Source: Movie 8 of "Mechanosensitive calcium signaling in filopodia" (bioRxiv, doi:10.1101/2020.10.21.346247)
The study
The authors use optical tweezers to pull on single filopodia of cultured human cells while imaging calcium, and use drugs and gene knockout to ask which channels, if any, affect calcium in the filopodia.

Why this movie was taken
It is part of the channel tests. The cell is a HEK-293 Piezo 1 knockout cell, with 1 μM GSK2193874 (inhibitor of the TRPV4 calcium channel) in the medium, added 30 min beforehand. Filopodia were induced by expressing mApple-myosin X (red), which usually clusters at filopodia tips. Green is the calcium sensor GCaMP6f, brighter when calcium rises. A concanavalin A-coated microbead held in the optical trap is attached to the tip of one filopodium; force is generated by moving the microscope stage away from the trap. Left panel: bright field, green and red combined. Right panel: green only. The printed clock runs from 0 to 120 s; the original was recorded at 2 frames per second, but this file has 121 frames, so about 1 s apart. No scale bar is visible.

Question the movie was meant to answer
With TRPV4 inhibited, does calcium change in the pulled filopodium or elsewhere in the cell during pulling, and if so, when and where?

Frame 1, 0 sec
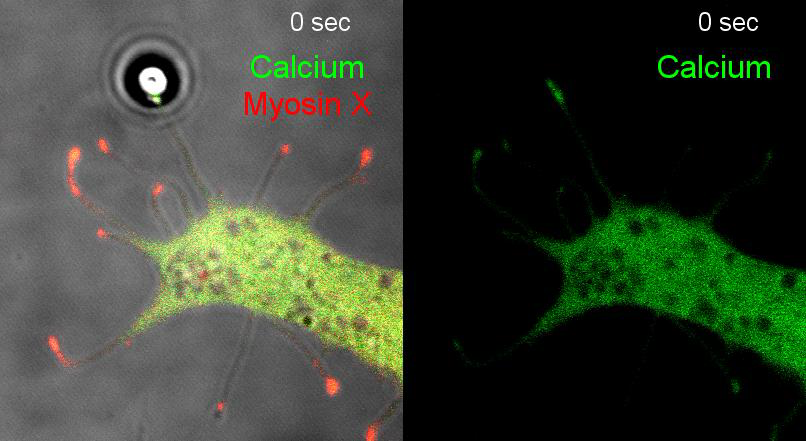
The cell holds its cytosolic calcium low against a much higher level outside, so any plasma-membrane channel opened by force could let calcium in. Its filopodia are thin membrane tubes around actin bundles. Myosin X walks toward the growing ends of those filaments, and here it has gathered at the tips of most free filopodia. The concanavalin A bead grips sugars on surface glycoproteins at one tip, so moving the stage should load that filopodium's membrane and, if the two are linked, its actin core. With Piezo1 knocked out and TRPV4 inhibited, the test asks whether some other route still raises calcium, and whether it starts in the filopodium or in the body.

At the start the cell looks at rest: GCaMP6f is moderate and fairly even through the cell body, apart from round compartments, probably vacuoles or vesicles, that exclude the cytosolic sensor. The shafts are faint, as expected where so little cytoplasm holds sensor. The bead-held tip is brighter than its own shaft and most other tips. That could be locally raised calcium, but also a wider tip holding more sensor, or an optical effect of the bead; one frame cannot separate these, or show whether pulling has begun.

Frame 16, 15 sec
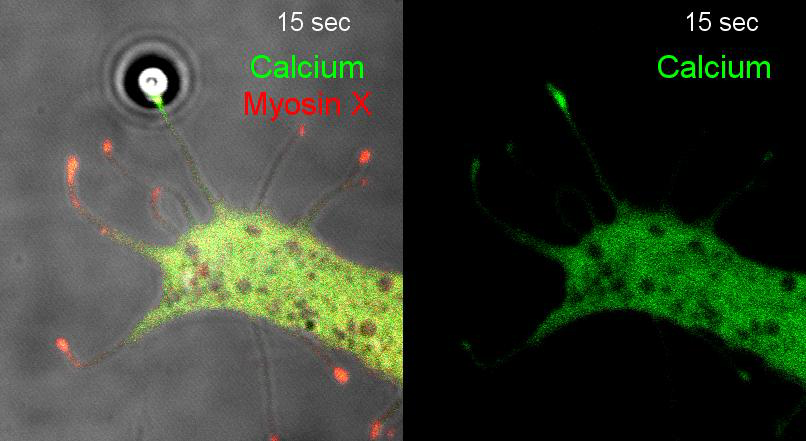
Calcium is probably starting to rise in the bead-held filopodium while the cell body stays at its resting level. GCaMP6f at the held tip creeps up over the first 8 s, reaches about twice its starting signal by 12 to 13 s, then levels off by 15 s. The bright zone reaches further down the shaft, and the upper shaft, though still faint, is easier to follow. Free filopodia do not brighten and the body stays about as bright as before, so this is not a cell-wide calcium wave reaching the tip.

Pulling is already under way: the body drifts steadily away from the bead from the first seconds, and the bead is drawn very slightly after it. In a fixed trap that displacement means tension is beginning to build, while the filopodium is only a few percent longer. If this is calcium entry, a route other than Piezo1 or TRPV4 could supply it, assuming the inhibitor blocks fully. More cytoplasm and sensor in the tip, or a better-focused tip, could also brighten it.

Several free filopodia bend and sweep, and the sensor-excluding compartments keep shifting, so the cell remains active.

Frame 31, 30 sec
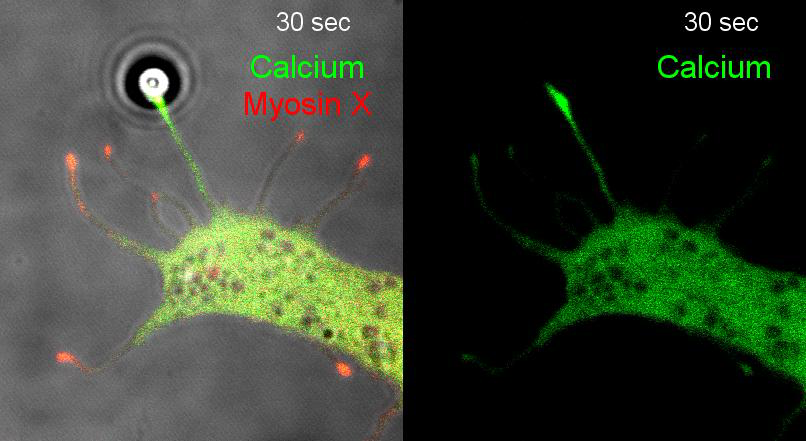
Calcium has probably now risen along the whole bead-held filopodium, while the cell body stays close to rest. After the pause, GCaMP6f at the held tip climbs again from 18 s, the upper shaft follows at about 19 s and the lower shaft by 21 to 23 s. At 30 s the shaft is still several times brighter than at 15 s. On top of this sustained rise, the shaft flashes at 25 and again at 27 s, most strongly in its lower half, falling back in the second between. Free filopodia do not brighten with it, and the cytoplasm beside the base brightens only slightly, so the signal is essentially confined to the loaded protrusion.

The tip-first order fits entry near the bead followed by spread down the shaft. The one-second flashes could be calcium bursts along the shaft, but a thin shaft swinging in and out of focus would look the same, so they do not show that calcium enters there. The body could dilute, buffer and pump away what reaches it. The bead continues to be drawn toward the cell while the filopodium is only about 5% longer, so tension rises with little stretch. With no volume marker, a thicker shaft remains possible.

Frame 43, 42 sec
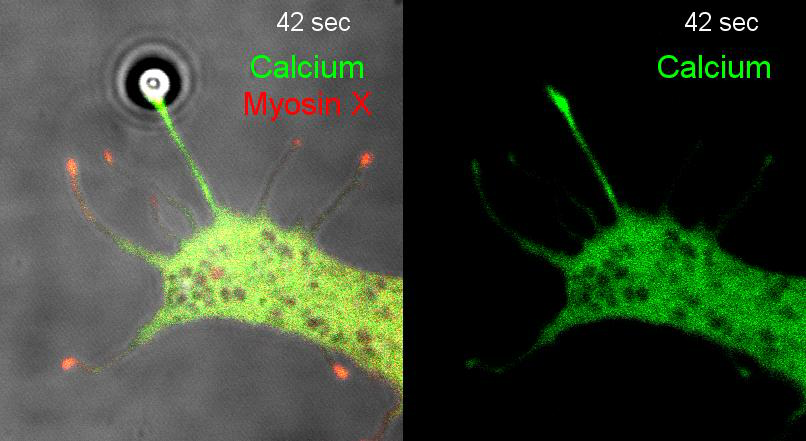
Calcium now appears to be rising in the cell body as well as in the bead-held filopodium, first in the cytoplasm near its base. After the flashes at 25 and 27 s, GCaMP6f brightens again along the shaft from about 36 s, most strongly in the lower half. By 40 to 42 s the cytoplasm around the base is brighter than before, and a weaker rise reaches further into the body. The held tip is already at the display's ceiling, so a further rise there could be hidden.

This timing and place suggest the signal is passing from the loaded filopodium into the body. The filopodium holds so little cytoplasm that calcium diffusing out of it would be heavily diluted. The body is therefore probably adding calcium itself, by release from the endoplasmic reticulum or by entry through membrane near the base; GCaMP6f cannot tell these apart. A thicker or better-focused shaft would not explain the brighter body. The free filopodia show no comparable rise. The bead is drawn steadily further toward the cell, so tension is still building, while the held filopodium is only slightly longer.

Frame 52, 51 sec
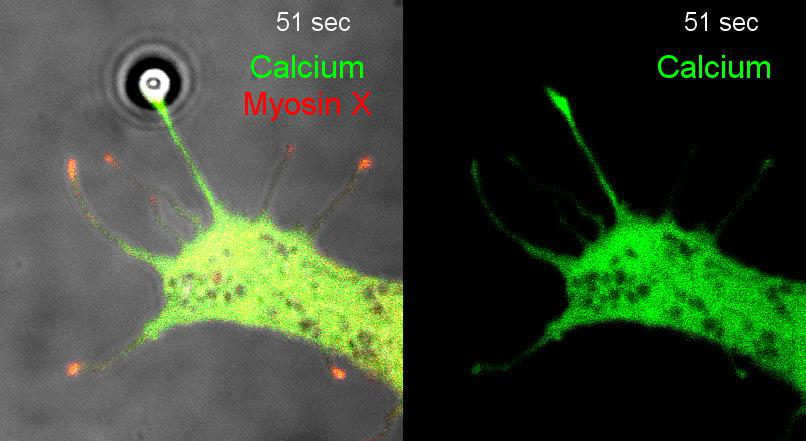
Calcium now steps up sharply in the cell body, first next to the base of the pulled filopodium and then much further in. The weak rise seen by 42 s did not build steadily: GCaMP6f in the body peaks at 44 to 45 s and eases back by 46 to 48 s, so that was a small transient rather than the start of continuous filling. By 50 s the cytoplasm near the base is brighter again, along with the lower shaft. One second later that region is far brighter and the rise extends across the body, while the held tip stays bright.

A subsiding pulse followed by an abrupt, larger one suggests calcium release that amplifies itself. IP3 receptors on the endoplasmic reticulum open more readily as calcium rises, and in HEK cells they give regenerative signals (PMC6127726), so they could amplify a local trigger this way. Entry near the base remains possible. The bead's displacement from the trap, which reports tension, grows smoothly with no jump, and the filopodium does not lengthen suddenly, so no sudden pull accompanies the step. The free filopodia brighten only slightly.

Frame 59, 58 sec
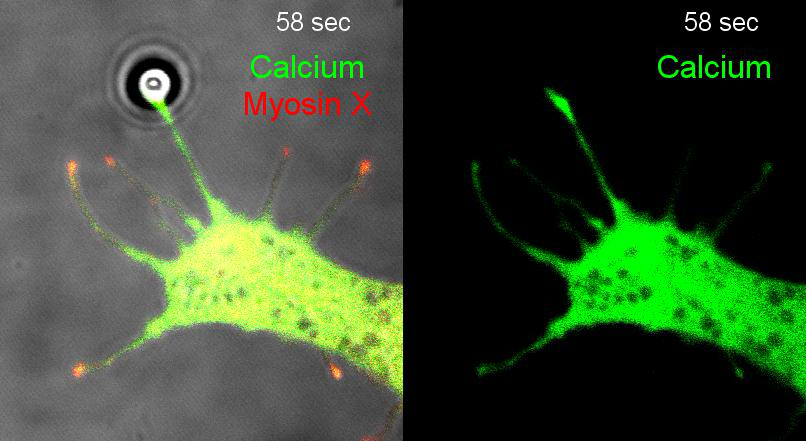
The cell body is now raising its own calcium in repeated, growing steps, strongest next to the base of the pulled filopodium. After 51 s, GCaMP6f there holds a plateau to 53 s, edges up at 54 s to a second plateau, then jumps at 58 s. By then the cytoplasm near the base saturates the display, hiding the true peak, and more distant cytoplasm is brighter too.

The held shaft does not brighten in step: it dims just below the tip, where a neck is forming, while the tip itself stays bright. Calcium arriving down the shaft therefore seems unlikely to supply this rise. Repeated release from the endoplasmic reticulum, with clearance holding the level between steps, would fit; pulsed entry near the base would too. The bead's position changes smoothly, so no new tug marks the jump. Long free filopodia brighten only slightly, but a short protrusion beside the base brightens clearly, probably sharing calcium with the adjoining cytoplasm.

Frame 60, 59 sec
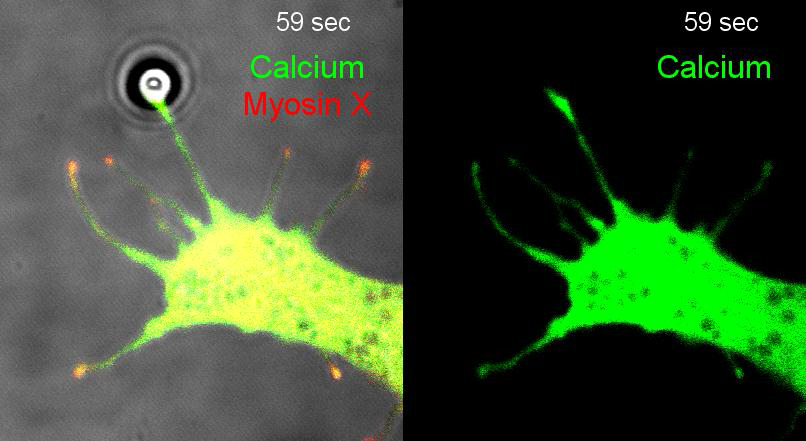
Calcium is now surging through the cell body as a wave that started near the base of the pulled filopodium. In one second, GCaMP6f saturation spreads from that region across most of the visible body, while the far end brightens but still lags. Diffusion of buffered calcium is probably too slow and dilute to do this alone, so calcium release is probably regenerative: calcium released from one patch of endoplasmic reticulum opens IP3 receptors on the next. Widespread membrane entry remains possible, and display saturation hides the true front and peak. The sensor-excluding compartments look less dark, probably from the glare of surrounding cytoplasm rather than calcium inside them.

The pulled shaft does not brighten and has not visibly lengthened, so the surge needs no fresh pulse along it. Two free filopodia near the wave brighten slightly, mainly at their bases. Calcium is probably entering them from the body, the reverse of the tip-first order in the pulled one.

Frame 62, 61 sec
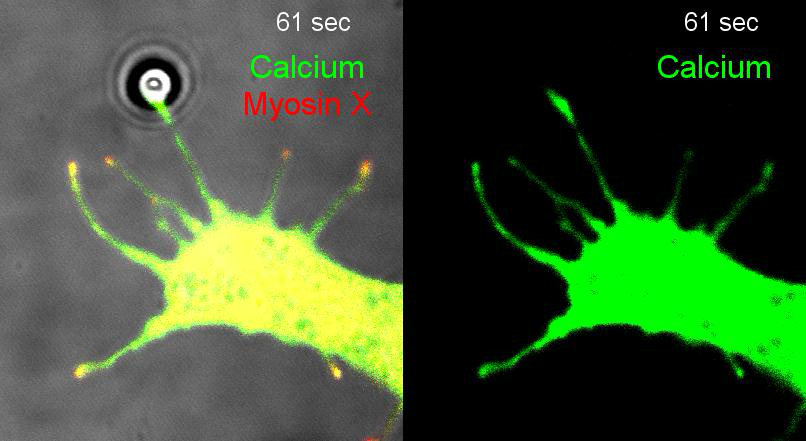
Calcium is now high throughout the visible cell body, and it is rising in the free filopodia too. By 60 s the far cytoplasm has nearly caught up with the region near the pulled filopodium, and by 61 s GCaMP6f saturates the display almost everywhere. The wave has therefore crossed the body without obvious weakening, which fits regenerative release from the endoplasmic reticulum, though widespread membrane entry would also fit. Saturation hides whether calcium is still climbing.

The free filopodia, brighter mainly at their bases at 59 s, now brighten along their shafts and at several tips, most clearly the long curved one. Calcium probably diffuses outward from the body, since filopodia generally lack endoplasmic reticulum; some entry through their own membranes remains possible. Their positions barely change, so movement or refocusing is unlikely to explain this.

The pulled shaft does not share the rise. Just below the held tip its signal has fallen by more than half since 51 s, leaving a dim neck between the tip and the rest of the shaft. With the body at its brightest, low calcium alone is an unlikely cause; the filopodium is probably thinning there under tension.

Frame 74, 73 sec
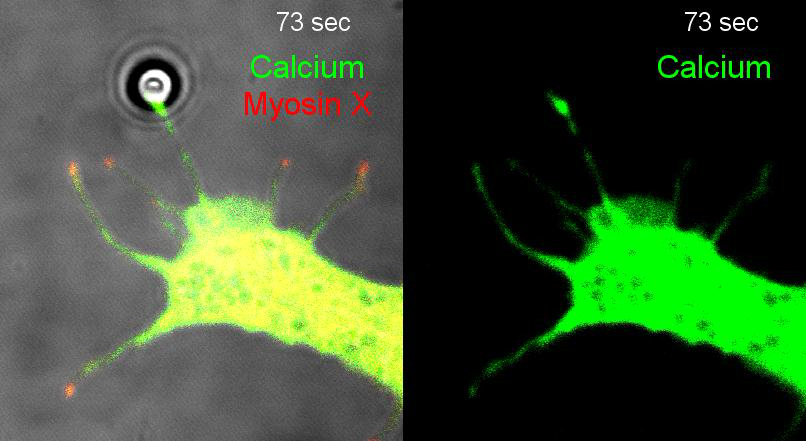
The cell is now pushing out a thin new edge beside the pulled filopodium, around the end of a two-peaked calcium surge. In the free filopodia, which are too thin to saturate the display, GCaMP6f peaks at 63 s, falls by about a third at 66 s, peaks again at 68 s and then declines. The sensor-excluding compartments briefly reappear at 65 to 66 s, vanish again by 69 s and return by 73 s, so the body probably pulses too before pumps take over.

From about 66 s the margin between the pulled filopodium and the next free one advances as a smooth, convex sheet, clearest at 71 to 73 s. Its weaker GCaMP6f probably reflects thin cytoplasm. A lamellipodium built by branched actin fits; a pressure-driven bleb is also possible. It follows the surge where the surge began, but one sequence cannot prove that calcium triggered it.

The neck in the pulled shaft opens into a gap, and the brighter shaft below withdraws toward the base. Its cytoplasm, perhaps with its actin core, is probably pulling away from the bead along a thin membrane tether, the usual outcome with concanavalin A beads in related work (PMC6689027). The held tip stays bright but its glow has shrunk by about a quarter. A short filopodium on the opposite margin shortens and retracts.

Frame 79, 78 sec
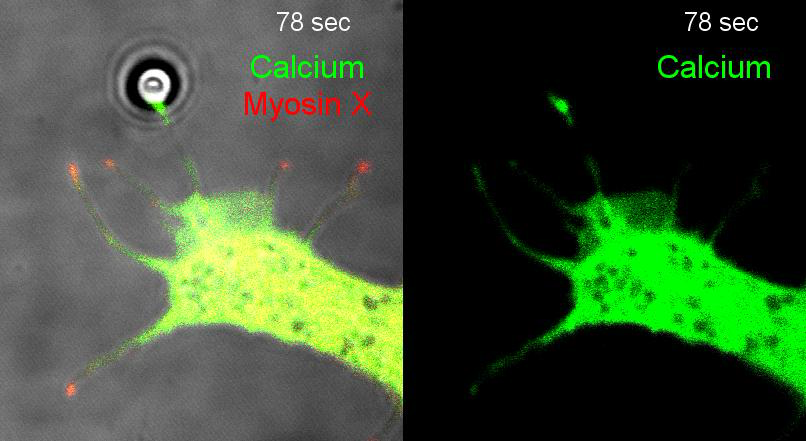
The cell is now clearing its calcium surge while its new edge keeps spreading between the filopodia. Step by step from 73 to 78 s, GCaMP6f falls out of saturation, first at the margins, and the sensor-excluding compartments stand out more sharply throughout the body. This gradual decline, against a wave that crossed in about two seconds, fits pumps returning calcium to the endoplasmic reticulum and out across the plasma membrane.

The sheet advances slightly and its front flattens between two filopodia. Brighter ribs running into it from the pulled filopodium's base are probably filopodial roots being engulfed. This favours a lamellipodium over a bleb. Thin cytoplasm also appears on the base's other side, by spreading or because fading calcium unmasks it.

The free filopodia dim further, though myosin X persists at their tips. The pulled shaft's gap widens as the stub below it keeps withdrawing faster than the body recedes, so the cytoplasm column is probably retreating from the bead. The held tip keeps fading slowly and is now well below its peak, yet stays brighter than the gap. Trapped sensor would explain this simply; continued local entry is also possible. The bead is still drawn toward the cell, so a connection must still carry tension.

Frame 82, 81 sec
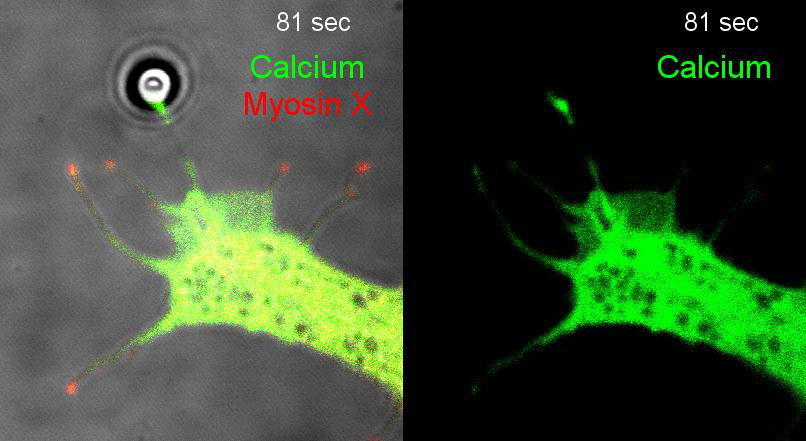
The cell keeps clearing calcium from its body, while the new edge beside the pulled filopodium has nearly stopped advancing. GCaMP6f falls further out of saturation from 78 to 81 s, and the sensor-excluding compartments sharpen, first toward the rounded end of the body and then along its length. The central cytoplasm below the new sheet stays saturated longest, perhaps because the cell is thicker there rather than because calcium clears later. No renewed step interrupts the decline, so removal by pumps now probably outpaces release or entry.

The sheet dims while its outline hardly changes, so its calcium is probably falling too. Its pause as calcium falls suggests a link, but membrane tension between the flanking filopodia could also hold its front straight.

The free filopodia fade further, with myosin X still at their tips. The pulled filopodium keeps its bright tip and a visible basal stub, with almost no signal between. The tip therefore still does not follow the body's decline, which leaves local entry or trapped sensor as explanations.

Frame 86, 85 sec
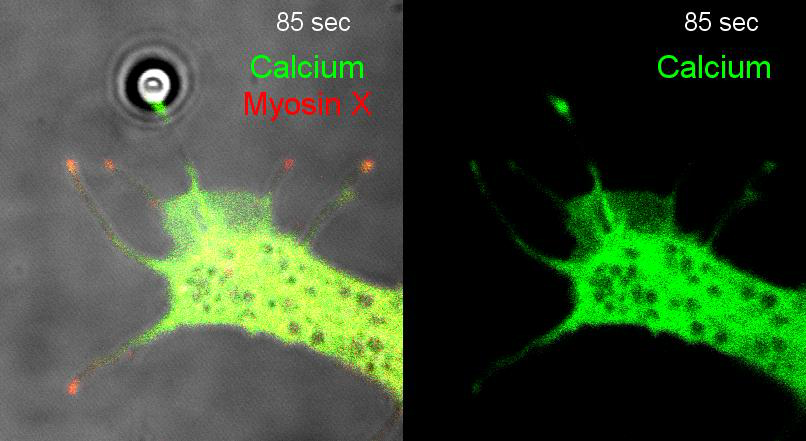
The cell is now spreading a second thin sheet on the other side of the pulled filopodium's base, while the decline of body calcium nearly pauses. From 82 to 85 s the cytoplasm there fills the notches between short ribs, turning a spiky margin into a smoother, convex edge. One of two ribs at the base also blends into the sheet. This confirms the spreading suspected at 78 s, and suggests branched actin filling in between filopodial bundles. The first sheet hardly advances; local tension or actin supply may decide where protrusion continues. GCaMP6f falls only slightly in the body, and the rounded end even brightens a little at 83 s, so release or entry probably almost matches pumping for these seconds.

The farther free filopodium beyond the first sheet brightens abruptly at 85 s, several-fold at its tip and at a mid-shaft swelling, with no matching rise in the body or the neighbouring filopodium. Its tip hardly moves and its myosin X changes little, so a local calcium rise is more likely than refocusing.

The pulled filopodium's tip stays bright, and a faint thread again links it to the basal stub. The bead is still drawn toward the cell, so the connection is intact but probably a thin membrane tether.

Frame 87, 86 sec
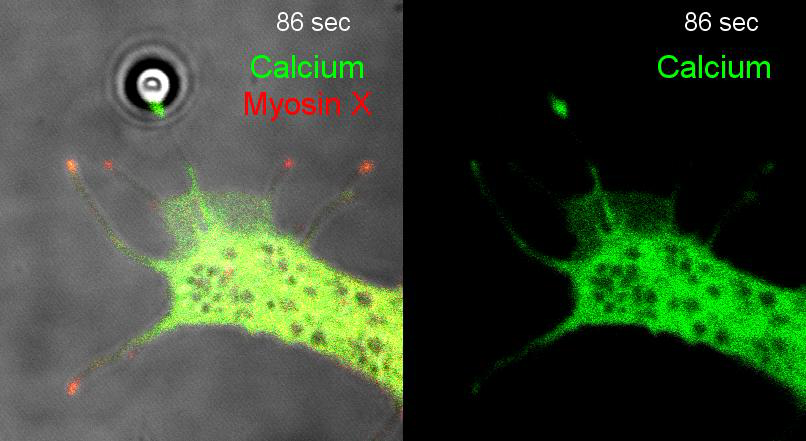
The cell resumes clearing calcium abruptly, starting at the front around the pulled filopodium. In one second GCaMP6f falls by nearly half in both thin sheets and by about a quarter near the base and in the rounded end, but by only a few percent in the far body, while the long curved free filopodium does not yet change. A drop so uneven is not a dimmer exposure of the whole image. Myosin X also stays bright at the free tips, so the cell has not simply left focus. Entry or release near the base has probably stopped, letting pumps empty the thinnest cytoplasm first, where there is most membrane for the volume.

The farther free filopodium loses much of its brightening at both tip and swelling, so the local calcium rise there was brief.

Both sheets keep their outlines as they dim, so neither has retracted. The pulled filopodium's tip dims slightly but remains bright, and the thread to its basal stub is barely detectable. The bead is just starting to shift, so any change in tension is only beginning.

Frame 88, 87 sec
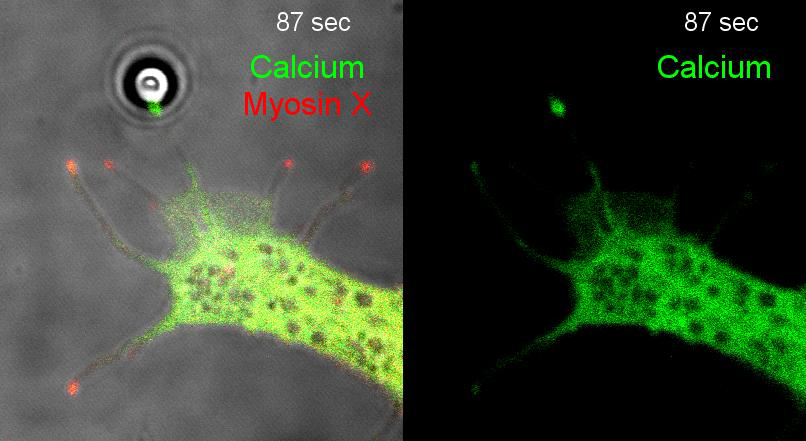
The cell keeps lowering calcium in its body, and the pulled filopodium begins to lose its tension. GCaMP6f falls by another quarter near the base and in the rounded end and by a third in both thin sheets, less in the far body, and now in the long free filopodium too. Near-saturated central patches shrink to remnants. Pumping into the endoplasmic reticulum and out of the cell, with little new supply, probably accounts for this. The rounded end, crowded with sensor-excluding compartments, stays dimmer than the cytoplasm behind it, through earlier clearance or less cytoplasm in the light path.

The farther free filopodium loses nearly all its remaining signal while myosin X still marks its tip, so the filopodium is still there and in view.

Both sheets fade without retracting, so their shape does not depend on calcium from second to second. The bead starts to slip back from the cell, which means the pull on it is easing. The held tip dims as well and draws up into a compact spot against the bead. Its calcium may now be falling with the body's, but its change of shape could also dim it.

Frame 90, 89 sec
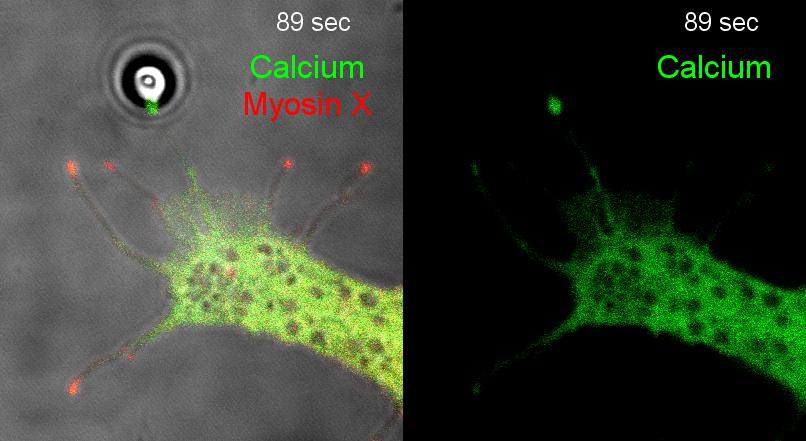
The pulled filopodium loses most of its tension while the cell is still clearing calcium from its body. Between 86 and 89 s the bead springs back from the cell, giving up about three quarters of the displacement it had gained, although the body itself keeps drifting away. The gap between bead and cell therefore lengthens quickly, to about 15% beyond the starting length. A bead going back toward the trap centre without being lost fits a slack membrane tether forming between it and the filopodium's core, as described for such pulls (PMC6689027). The held tip, which shows little myosin X, rounds up on the bead and has dimmed by about a third since 85 s. The thread to the basal stub becomes easier to follow, so the filopodium has not broken.

GCaMP6f falls again in the body at 88 and 89 s, and the last near-saturated patches disappear. The rounded end remains dimmer than the cytoplasm behind it. Both thin sheets fade but keep their outlines, and the free filopodia show no recovery. Calcium and tension fall over the same few seconds, which would fit tension having sustained entry, but a single coincidence cannot show that.

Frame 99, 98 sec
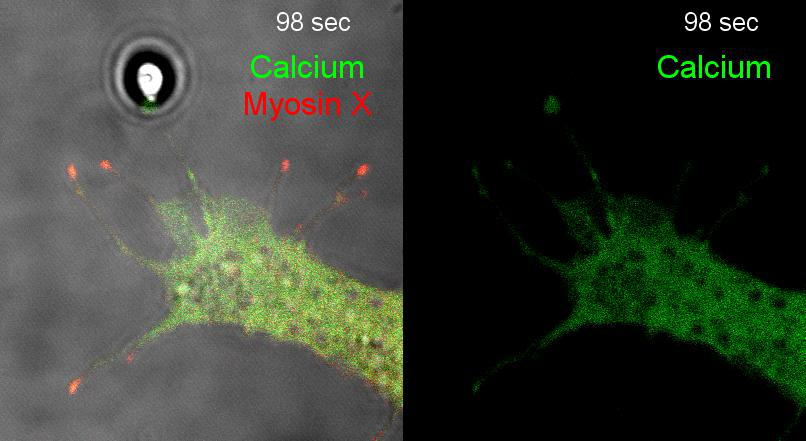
The cell keeps lowering its body calcium slowly from 89 to 96 s: GCaMP6f fades gradually with no new step or wave. Pumps therefore still seem to outpace release and entry, more gently than around 86 to 89 s. The held tip fades faster, losing over a third of its signal by 96 s and returning to about its starting brightness. This happens before any focus change, so calcium there is probably falling now that tension is largely gone, or its trapped sensor is spreading or bleaching. The basal shaft and a thin thread stay visible.

The sharp drop at 98 s is not safely calcium. The body and held tip dim together and the sensor-excluding compartments blur, yet the free filopodia become clearer, with brighter myosin X at several tips. The focal plane has probably shifted. The bead also returns past its starting position and looks different, partly from focus, so little tension is left. The free filopodia's reappearance also means that their earlier fading may partly have been focus.

Both thin sheets persist with only a dark gap now clear between one sheet and the pulled filopodium's root. That may be a real notch or just this plane, but neither sheet has collapsed as calcium falls.

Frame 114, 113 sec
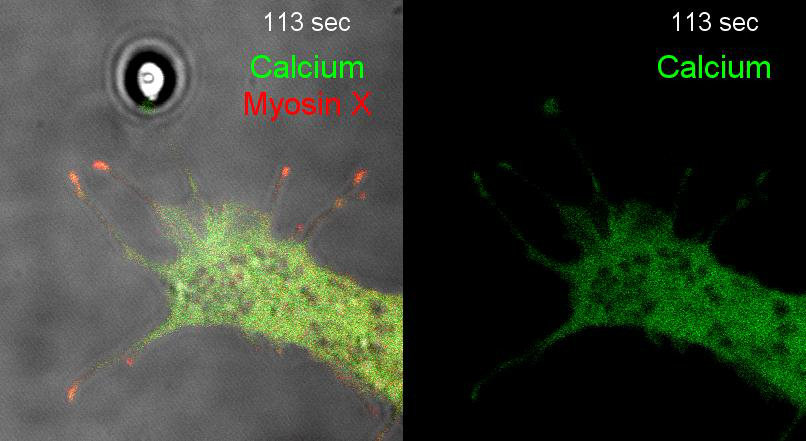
The cell has settled near a low calcium level in its body. From 98 to 113 s GCaMP6f shows no new step or wave and creeps up by about 15%. The myosin X signal in the body rises by a similar fraction, so more cytoplasm in the focal plane explains the creep better than calcium does. Pumping and leak are probably close to balance, so the large surge was a single episode within this recording, although whether calcium has fully returned to rest is uncertain.

The first sheet stops looking smoothly convex: its front becomes more uneven and may draw back slightly. Branched actin growth there has probably slowed relative to rearward flow, though a thin edge can also fade with focus. Small spikes and ruffles appear on the opposite margin.

The held tip stays faint and nearly steady on a bead that remains near its starting position, so the filopodium carries little tension even though the cell keeps drifting away. The basal shaft only flickers, as a thin thread moving through focus would. Free filopodia continue small sweeps with clear myosin X at their tips, and the cluster at one tip looks elongated, perhaps because that tip is bending.

